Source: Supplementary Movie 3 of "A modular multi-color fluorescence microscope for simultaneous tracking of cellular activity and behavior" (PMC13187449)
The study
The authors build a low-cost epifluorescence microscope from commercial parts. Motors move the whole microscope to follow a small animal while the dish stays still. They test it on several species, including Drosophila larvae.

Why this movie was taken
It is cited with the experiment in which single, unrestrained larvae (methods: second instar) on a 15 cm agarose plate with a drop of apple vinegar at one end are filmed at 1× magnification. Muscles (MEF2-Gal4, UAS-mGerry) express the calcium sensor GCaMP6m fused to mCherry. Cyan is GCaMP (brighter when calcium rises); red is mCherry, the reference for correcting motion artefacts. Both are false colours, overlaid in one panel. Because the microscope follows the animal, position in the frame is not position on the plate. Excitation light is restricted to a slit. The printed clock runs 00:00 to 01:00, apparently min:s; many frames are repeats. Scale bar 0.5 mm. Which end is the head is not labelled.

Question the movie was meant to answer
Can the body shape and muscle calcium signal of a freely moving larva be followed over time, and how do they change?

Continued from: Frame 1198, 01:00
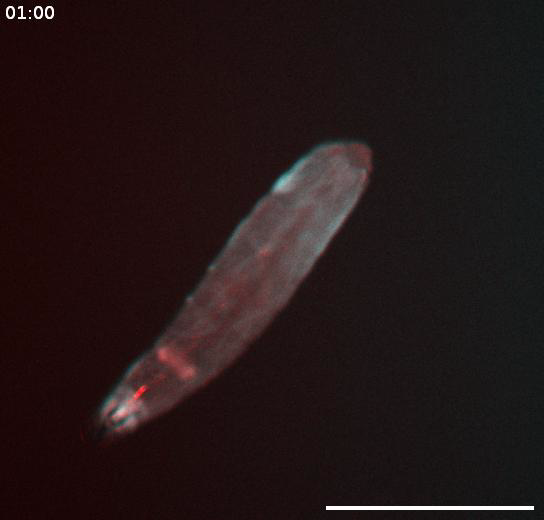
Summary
The larva crawls by passing muscle contraction from tail to head around a pressurised body. In other work, motor neuron input raises muscle calcium, which triggers shortening. Here 57 waves of GCaMP crossed mid-body in the minute, every one from the thickened rear through the trunk to the anterior flanks, where a tail band relit. Each took about half a second from rear to front trunk, and strides came about every 1.0 s. The head extended while the rear was active, and the mouthparts drew back as the front contracted, probably helped by internal fluid pressure.

The larva steered by aiming its front, usually once a wave had reached the head and the rear was starting again, after which successive waves carried the trunk onto the new heading. Small bends of 15-25° fitted inside ordinary strides. Large sweeps came with longer gaps: 1.4 s at 00:11, 1.8 s at 00:17-00:18 and about 1.4 s at 00:57. It swept to both sides at 00:16-00:18, made a bend of about 70° and completed that turn by 00:21. It then wove with small corrections until 00:49, when it began a sweep, reversed it by 00:51, and turned again at 00:57-00:59. It was nearly straight at 01:00.

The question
The movie largely answers yes. Body shape can be followed for the full minute: nearly straight at 00:00 and 01:00, sharply bent at 00:18, front-only bend at 00:49. Muscle calcium can be followed by region, and single waves can be tracked through the body. In most large and many small bends GCaMP was higher on the inner flank just behind the head than mCherry explains, which supports one-sided contraction, though the 00:11 sweep showed no clear difference. Rear-flank differences are shared by mCherry, so they reflect body roll or crowded fibres. Single muscles are not resolved, and the overlay gives no calibrated GCaMP/mCherry ratio. Vinegar guidance cannot be judged, since position on the plate is not shown.

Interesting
First, aiming the front did not commit the larva: the sweeps at 00:16 and 00:49 were each followed by one wave and then a sweep to the other side. The same pattern is described in larvae responding to temperature (PMC3156121). I am confident of the reversals, not their cause; repeat with a measured odour gradient, plate coordinates and anosmic (Orco mutant) larvae.

Second, small and large steering treated the wave rhythm differently: small bends left it at one per second, while the largest sweeps delayed the next wave. Two motor programs may share the front, one added to crawling and one that holds it back. I am confident of the delays but they are few; more larvae, with sweep size plotted against wave interval, would test whether the change is gradual or a switch.

Third, the tail band relit as each wave reached the head, even when a sweep then delayed the next wave. The end of one wave may prime the tail, with a separate signal releasing the wave. I am confident of the overlap, less of the idea; silencing mid-body motor neurons optogenetically during faster imaging would show whether the tail needs the previous wave to finish.

